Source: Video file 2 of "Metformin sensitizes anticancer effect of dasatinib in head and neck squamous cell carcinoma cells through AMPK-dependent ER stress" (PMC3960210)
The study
The authors treat human head and neck squamous cell carcinoma cell lines with dasatinib, a Bcr-Abl and Src kinase inhibitor, and test whether ER stress, the energy sensor AMPK and the receptor EGFR play a part in the response. c-Cbl is a protein known to act in EGFR endocytosis and lysosomal degradation.

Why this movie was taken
To follow EGFR and c-Cbl in living cells during drug treatment. HSC3 cells were co-transfected with EGFR-RFP (red) and c-Cbl-GFP (green) and recorded by time-lapse confocal microscopy. One merged panel, 10 frames, 512 by 512 pixels; yellow or orange can appear where red and green overlap. The drug is probably dasatinib; the companion movie used brefeldin-A, an ER stress inducer, and the file has no caption or label to confirm which is which. Dose, frame interval, time of drug addition and scale are not given for this movie. Expression differs between cells.

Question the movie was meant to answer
Where are EGFR and c-Cbl in the cell during treatment, and does their overlap change or stay the same over time?

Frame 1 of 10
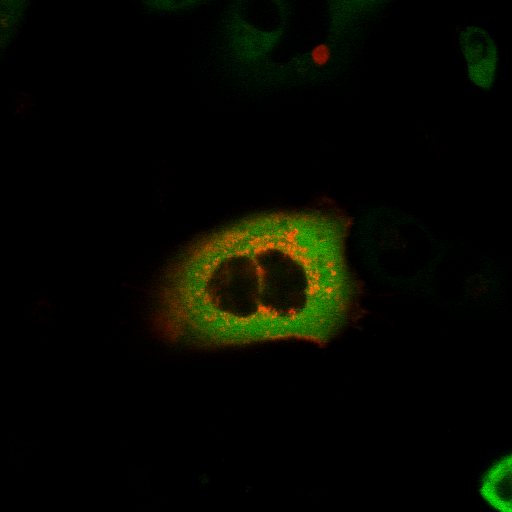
This HSC3 carcinoma cell carries two tagged partners in receptor turnover: EGFR, a membrane-spanning growth factor receptor, and c-Cbl, a cytosolic ubiquitin ligase. In other cells, EGFR travels through the ER and Golgi to the plasma membrane. Once activated and phosphorylated, it recruits c-Cbl directly or through Grb2, and ubiquitination then directs the internalised receptor to lysosomes. The experiment asks whether drug treatment, probably dasatinib, brings the two together and sends EGFR down this route. Src inhibition and ER stress could both affect it.

EGFR-RFP is already split between the surface, where it outlines the concave cell edge and thin protrusions, and many puncta crowded around the two closely apposed nuclear profiles (two nuclei or one deeply lobed nucleus). The puncta are probably endosomes or lysosomes, though some could be newly made receptor in the Golgi. c-Cbl-GFP fills the cytoplasm and is largely excluded from the nuclei, as expected of a mostly soluble pool. It shows no clear enrichment on the puncta, so their mixed signal may only reflect cytosolic c-Cbl around them and doesn't prove binding. Several neighbours show c-Cbl with little EGFR, leaving this cell as the main informative one. Because drug timing is unknown, this may not be an untreated baseline, and overexpression alone could fill the internal pool.

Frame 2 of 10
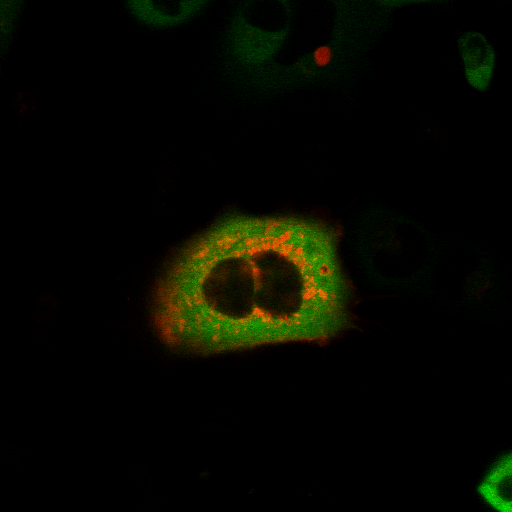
The cell appears to be gathering EGFR into larger internal compartments. EGFR-RFP puncta beside and above the nuclei are coarser and more clustered than before, and a ring of receptor now surrounds a lumen that excludes c-Cbl, in the cytoplasm between the nuclei and the cell edge. A ring means that EGFR sits on the limiting membrane of a swollen vesicle, which favours an endosome or macropinosome over Golgi for this structure. Endosome clustering or fusion could produce this coarsening, though a small focus shift could also bring more puncta into the optical section.

The plasma membrane still carries EGFR, and the EGFR-bearing spikes on the right side persist, but the rim along the lower right edge is thinner and dimmer as that edge straightens. Internalisation is possible, but the cell is also changing shape: its upper left border bulges while its upper right corner draws in. c-Cbl-GFP remains diffuse and does not visibly collect on the ring or clusters, so more internal EGFR signal has not brought clear c-Cbl recruitment.

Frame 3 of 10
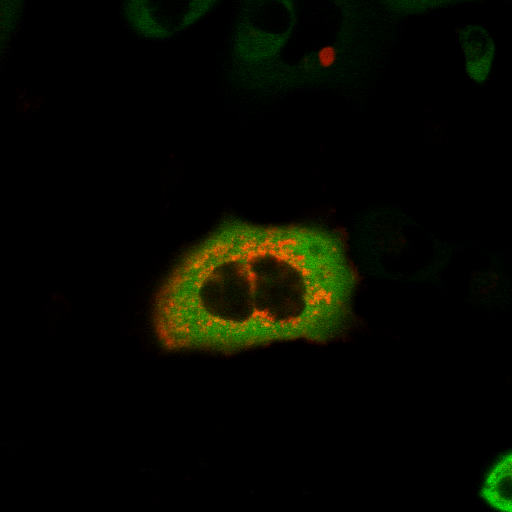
The cell keeps its internal EGFR pool beside the nuclei while its edge remodels. EGFR-RFP clusters persist in the cleft between the nuclear profiles and along their outer sides, as expected if endosomes or Golgi membranes are held near the cell centre, probably by microtubules. They are not clearly larger than before, and finer puncta are now resolved toward the left end, so the progressive coarsening I suggested earlier is not supported.

The EGFR-lined ring is no longer visible. That vesicle may have shrunk, fused or left the optical section. A separate, larger c-Cbl-excluding vacuole near the upper right edge has no clear EGFR rim, so not every swollen compartment carries much receptor.

The right side now bulges outward with patchy EGFR along its margin, and the long EGFR-bearing spikes that stood there are mostly gone, perhaps overrun by the advancing edge, pulled in or out of focus. The upper margin has begun to flatten toward the nuclei and the lower rim becomes irregular. Surface receptor persists, and net internalisation isn't evident. c-Cbl-GFP fills the bulge but stays diffuse, with no distinct recruitment to EGFR clusters or membrane.

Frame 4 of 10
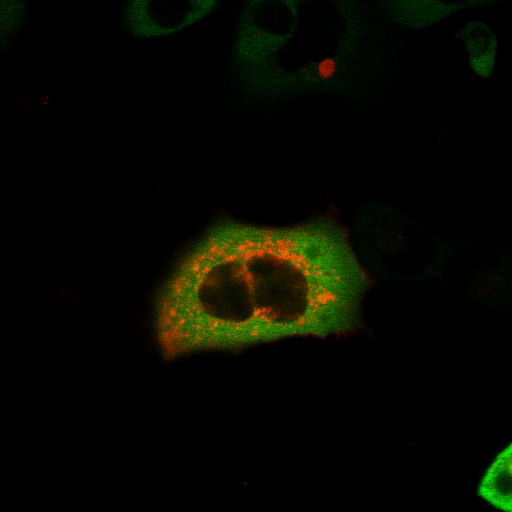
The cell is pulling itself into a more angular shape without gaining much area, while the distribution of its two tagged proteins barely changes. The right side pushes out toward the faint neighbour and the lower left corner extends, but the upper margin curves inward between two corners, so the footprint grows by only about 2%. EGFR-bearing threads trail from the upper right and lower right corners, like retraction fibres or tethers to neighbours. Inward-curving edges between corners usually mean that actomyosin tension is pulling on membrane held at adhesions, so the cell probably still has working adhesions and contractility. If dasatinib is present, it has not stopped this remodelling.

EGFR-RFP stays in puncta over the nuclei, in the cleft and in the cluster to their right, which holds its place even as the nearby edge moves. That fits a pool anchored near the cell centre. EGFR also remains along the right and lower margins, so the surface pool is not cleared. The c-Cbl-excluding vacuole persists, still without a clear EGFR rim, and c-Cbl-GFP remains diffuse, with no visible increase in recruitment to EGFR.

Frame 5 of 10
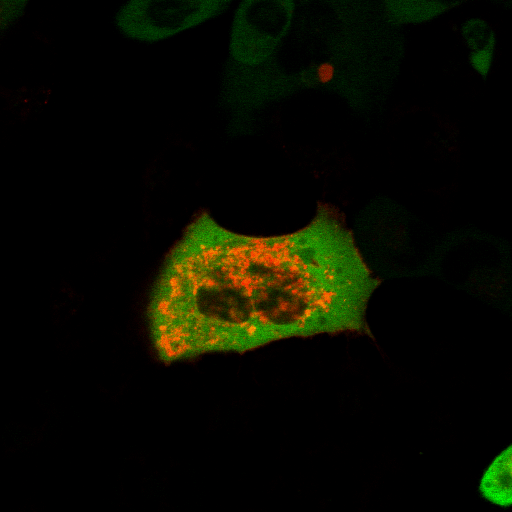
The cell holds a wide, tensed footprint while its EGFR remains both at the surface and inside. The upper margin now forms a smooth, deep arc between two sharp corners, and a smaller arc cuts into the right side, strengthening the case for contractile tension between adhesions. Some corners lie against neighbouring cells, so these adhesions could be to cells as well as to substrate. EGFR-RFP lines the edges as a thin, sharp rim, which weakens my frame 2 suggestion of internalisation.

EGFR puncta look denser above the nuclei and now appear across the nuclear profiles, whose dark areas have shrunk. Both tagged proteins brighten by the same factor, nearly half again over the whole cell, as edges and corner threads sharpen and neighbours change profile. The optical section has probably moved toward the substrate, so this isn't good evidence of new uptake, synthesis or nuclear entry. Some of the apparent spreading may share that cause.

The c-Cbl-excluding vacuole looks more irregular, with smaller ones nearby, but most lack EGFR rims. c-Cbl-GFP stays diffuse. A compact, bright EGFR body now stands out just below the seam between the nuclei, but its c-Cbl barely exceeds the surrounding cytosol, and the mixed signal in left-side puncta could likewise be cytosol, not recruitment.

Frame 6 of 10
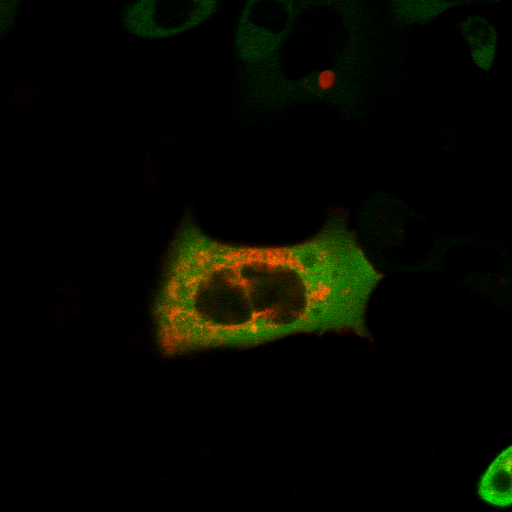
The cell keeps its EGFR mostly outside the nuclei. EGFR-RFP puncta that seemed to lie across the nuclear profiles are gone from most of their area, leaving two broad, dark interiors ringed by receptor. Nuclei in neighbouring cells also look larger and clearer, and both proteins fall back to their earlier brightness, so the section has probably returned from near the substrate to the middle of the nuclei. This supports reading the earlier puncta as vesicles over or under the nuclear surface, not nuclear EGFR. A thin seam with EGFR clusters at both ends separates the profiles, consistent with cytoplasm between two nuclei or in a deep fold.

The upper margin sits closer to the nuclei, between longer, tapering corners, and confines EGFR vesicles to a narrow band. The arc deepens even though the section has moved back, so continued contractile tension is a likely cause. EGFR still marks the right and lower-right margins; its weaker rim elsewhere coincides with blurred edges, so uptake isn't shown. c-Cbl-GFP remains diffuse with one possible exception: the compact EGFR body below the seam now carries about a quarter more c-Cbl than the cytosol around it. The more blended left-side signal is probably blur, not recruitment.

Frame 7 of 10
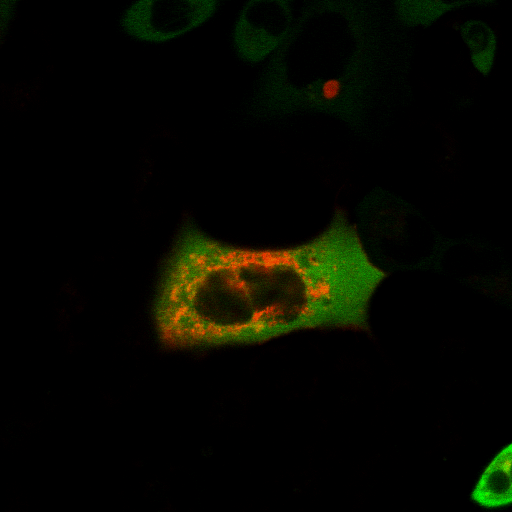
The cell holds its tensed shape and its central EGFR store, and some EGFR vesicles now show slightly more c-Cbl than the cytosol around them. On the left, puncta form short strings, perhaps linked endosomes or tubules, and c-Cbl-GFP follows the same strings, about a tenth or more above local cytosol. The patch below the seam is broader and its EGFR dimmer than before, but its c-Cbl stays about a third above its surroundings. Weak c-Cbl recruitment to a subset of endosomes could produce this. So could thicker cytoplasm around the vesicles, and the better focus here helps the match to show.

EGFR clusters above the nuclei and to their right are just as bright but carry no such c-Cbl excess. That argues against simple leakage of EGFR-RFP signal and against a cell-wide shift, and most c-Cbl remains diffuse.

At the periphery, the upper right corner narrows from a blunt, EGFR-bearing tip to a taper, still joined to the faint, curved thread that already ran beyond it. The lower left corner draws in a little, while EGFR still marks the right and lower-right margins, so the surface pool is not cleared. A small dark lumen with EGFR beside it now lies next to the c-Cbl-excluding vacuole, so some swollen compartments may carry receptor.

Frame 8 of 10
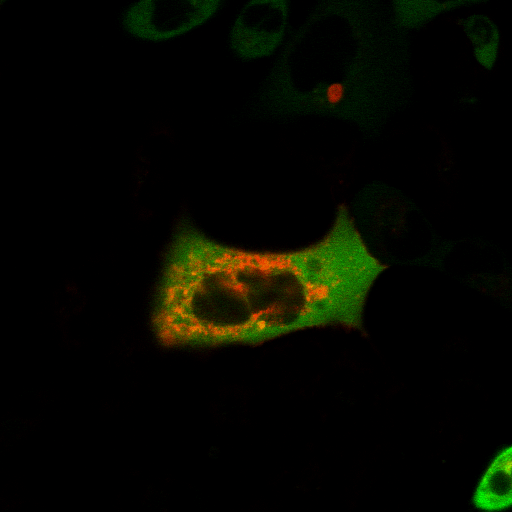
The cell keeps most EGFR and c-Cbl in separate patterns, but one small compartment may hold both. The patch below the seam is again a compact, bright spot, as in frame 6, and its c-Cbl-GFP is again about a third above the surrounding cytosol, so cytosol alone explains it less well. It could be an endosome or lysosome where c-Cbl joins EGFR. An autofluorescent lysosome could look similar, although granules in untransfected neighbours are far dimmer. Left-side EGFR strings also keep a weak c-Cbl match, whereas the clusters above and to the right of the nuclei show none, so this isn't a cell-wide shift.

Beside the nuclei, the c-Cbl-excluding vacuole looks rounder and clearer, without a distinct EGFR rim. The small EGFR-edged lumen is no longer visible; it may have fused, collapsed or left the section.

The upper right corner tapers to a finer tip, with the EGFR-bearing thread beyond it now fainter and straighter. The upper arc sits a little deeper and the lower right side draws slightly inward, consistent with continued tension, and the right margin still carries EGFR.

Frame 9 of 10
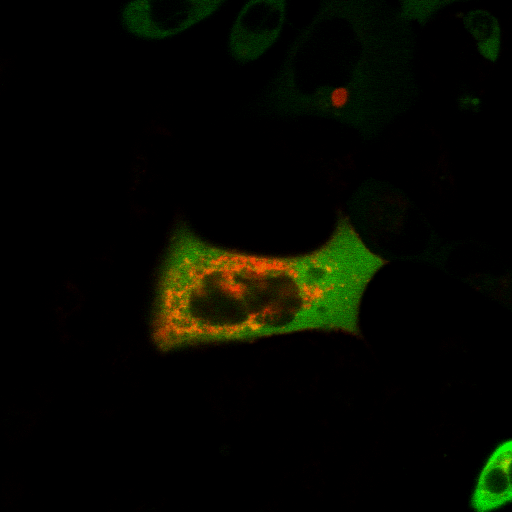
The cell is rearranging its internal EGFR vesicles without sending them to a new destination. The compact EGFR-RFP cluster to the right of the nuclei has loosened into smaller puncta, some trailing outward. A few puncta now sit beside and above the flattened c-Cbl-excluding vacuole. Endosomes separating and moving along microtubules could produce this, although a slightly different optical section could too. The puncta touch only parts of the vacuole, so they may be neighbouring endosomes rather than receptor in its membrane.

The mixed-signal spot below the seam has joined a string of adjoining EGFR clusters and looks less separate, but its c-Cbl-GFP still stands about a third above nearby cytosol. That supports a lasting compartment, which may be docking with its neighbours. The weak c-Cbl match on left-side EGFR strings also persists. Elsewhere c-Cbl-GFP remains diffuse and fills the vesicle-poor right-hand lobe, so the two proteins have not come together across the cell.

The upper right tip is shorter, the thread beyond it is no longer visible and the lower right corner draws in slightly, consistent with retraction under tension. EGFR still lines the right and lower-right margins, so a surface pool persists.

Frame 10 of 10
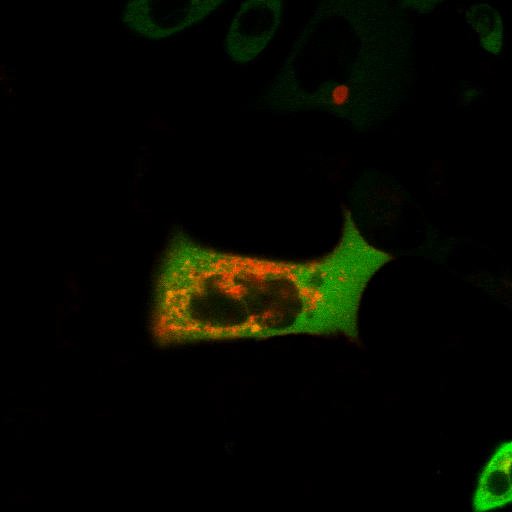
The cell ends the movie narrower, with EGFR still at its surface and around the nuclei and c-Cbl mostly diffuse. The upper margin cuts further inward beside the lobe, leaving a deeper notch and a longer, finer upper right corner, which argues against the continued tip retraction I described. The footprint is now about 16% smaller than in frame 1, probably because contractile tension keeps pulling the edge in between its anchored corners. The whole-cell EGFR-RFP and c-Cbl-GFP signals in the section stay within about 2% of frame 1, so neither tagged protein shows clear net loss, though one optical section can't prove it.

The EGFR-RFP cluster to the right of the nuclei looks compact again and a few puncta lie farther out, so last frame's loosening was probably ordinary vesicle movement or a focus change. c-Cbl is about a third brighter in the vesicle-poor right lobe than on the crowded left.

The mixed-signal spot below the seam is compact again, with c-Cbl still well above its surroundings, so it remains the best candidate for local EGFR–c-Cbl overlap. Some left-side puncta also coincide with modest c-Cbl peaks. Thicker cytosol could contribute, and an unusually autofluorescent body isn't excluded. This cell shows no clear surface clearance or cell-wide c-Cbl recruitment, although brief or low-level binding could escape detection.

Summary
EGFR spans membranes and moves between the surface and internal vesicles, whereas c-Cbl is a cytosolic ubiquitin ligase that, in other cells, binds activated EGFR directly or through Grb2 and promotes its ubiquitination (PMC4538861), which favours lysosomal degradation. In frame 1 the main HSC3 cell already holds EGFR at its edge and in puncta around two nuclear profiles, with c-Cbl diffuse in the cytoplasm. From frame 3 the cell changes from rounded to angular, and its margins become arcs between corners, probably through actomyosin tension between adhesions. The upper arc keeps deepening to frame 10, by which time the footprint is about 16% smaller.

Internal EGFR looks more crowded in the later frames. Vesicle clustering could cause this, but so could cell narrowing or a focus shift. Frame 5 is the clearest shift: both proteins brighten by the same factor and then return. EGFR persists at the surface, and c-Cbl stays mostly diffuse, apart from one mixed-signal spot (bright in EGFR from frame 5, with extra c-Cbl from frame 6) and a weak match on left-side vesicles from frame 7. Only frame numbers are available as times, so no rates follow.

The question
This movie answers partly. EGFR is at the margin and in perinuclear vesicles throughout, and c-Cbl is mainly cytosolic and largely outside the nuclei. Across the main cell overlap does not rise; the two patterns separate somewhat as the lobe fills with c-Cbl but few vesicles. Locally it may rise a little. The spot below the seam carries about 25 to 40% more c-Cbl than nearby cytosol in frames 6 to 10, and left-side EGFR puncta coincide with small c-Cbl peaks in frames 7 to 10. Equally bright EGFR clusters above and to the right of the nuclei lack this, so simple RFP bleed-through is unlikely, and granules in untransfected cells are far too dim to match the spot. Thicker cytosol, focus or an unusual autofluorescent body could still contribute. Whole-cell EGFR signal in the section is about the same in frames 1 and 10, so net degradation isn't shown. The companion movie's cell shrinks by about 60% in area and carries large vacuoles and bright EGFR bodies, but it was also drug-treated and is no control. An untreated control and a known drug time are missing, and one informative cell cannot show whether the drug caused or prevented any change.

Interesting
1. The cell keeps EGFR vesicles around the nuclei and on its left side, while the broad right-hand lobe holds c-Cbl but few puncta (frames 6 to 10). By frame 10 c-Cbl is about a third brighter there than on the left. The lobe may lack microtubule tracks, or c-Cbl may fill space that vesicles occupy elsewhere. I am fairly sure of the asymmetry, not its cause. Label microtubules, Rab5, LAMP1 and Golgi in z-stacks, and depolymerise microtubules.

2. A strongly c-Cbl-expressing neighbour shows an EGFR-RFP patch beside its nucleus, first cut by the field edge in frames 4 and 5 and clearer from frame 6 as more of the cell enters view. c-Cbl there lies within the bright end of that cell's cytosol, so recruitment is not shown. EGFR and c-Cbl may still meet in a late endosome there. Confidence is low. Test with FRET and c-Cbl that cannot bind EGFR.

3. A neighbour carries one large, round RFP-positive body near its nucleus that persists and moves with it. It may be a lysosome, aggregate or engulfed debris. Its persistence is clear, its identity unknown. LAMP1 staining and an antibody to the EGFR extracellular domain would help distinguish these.

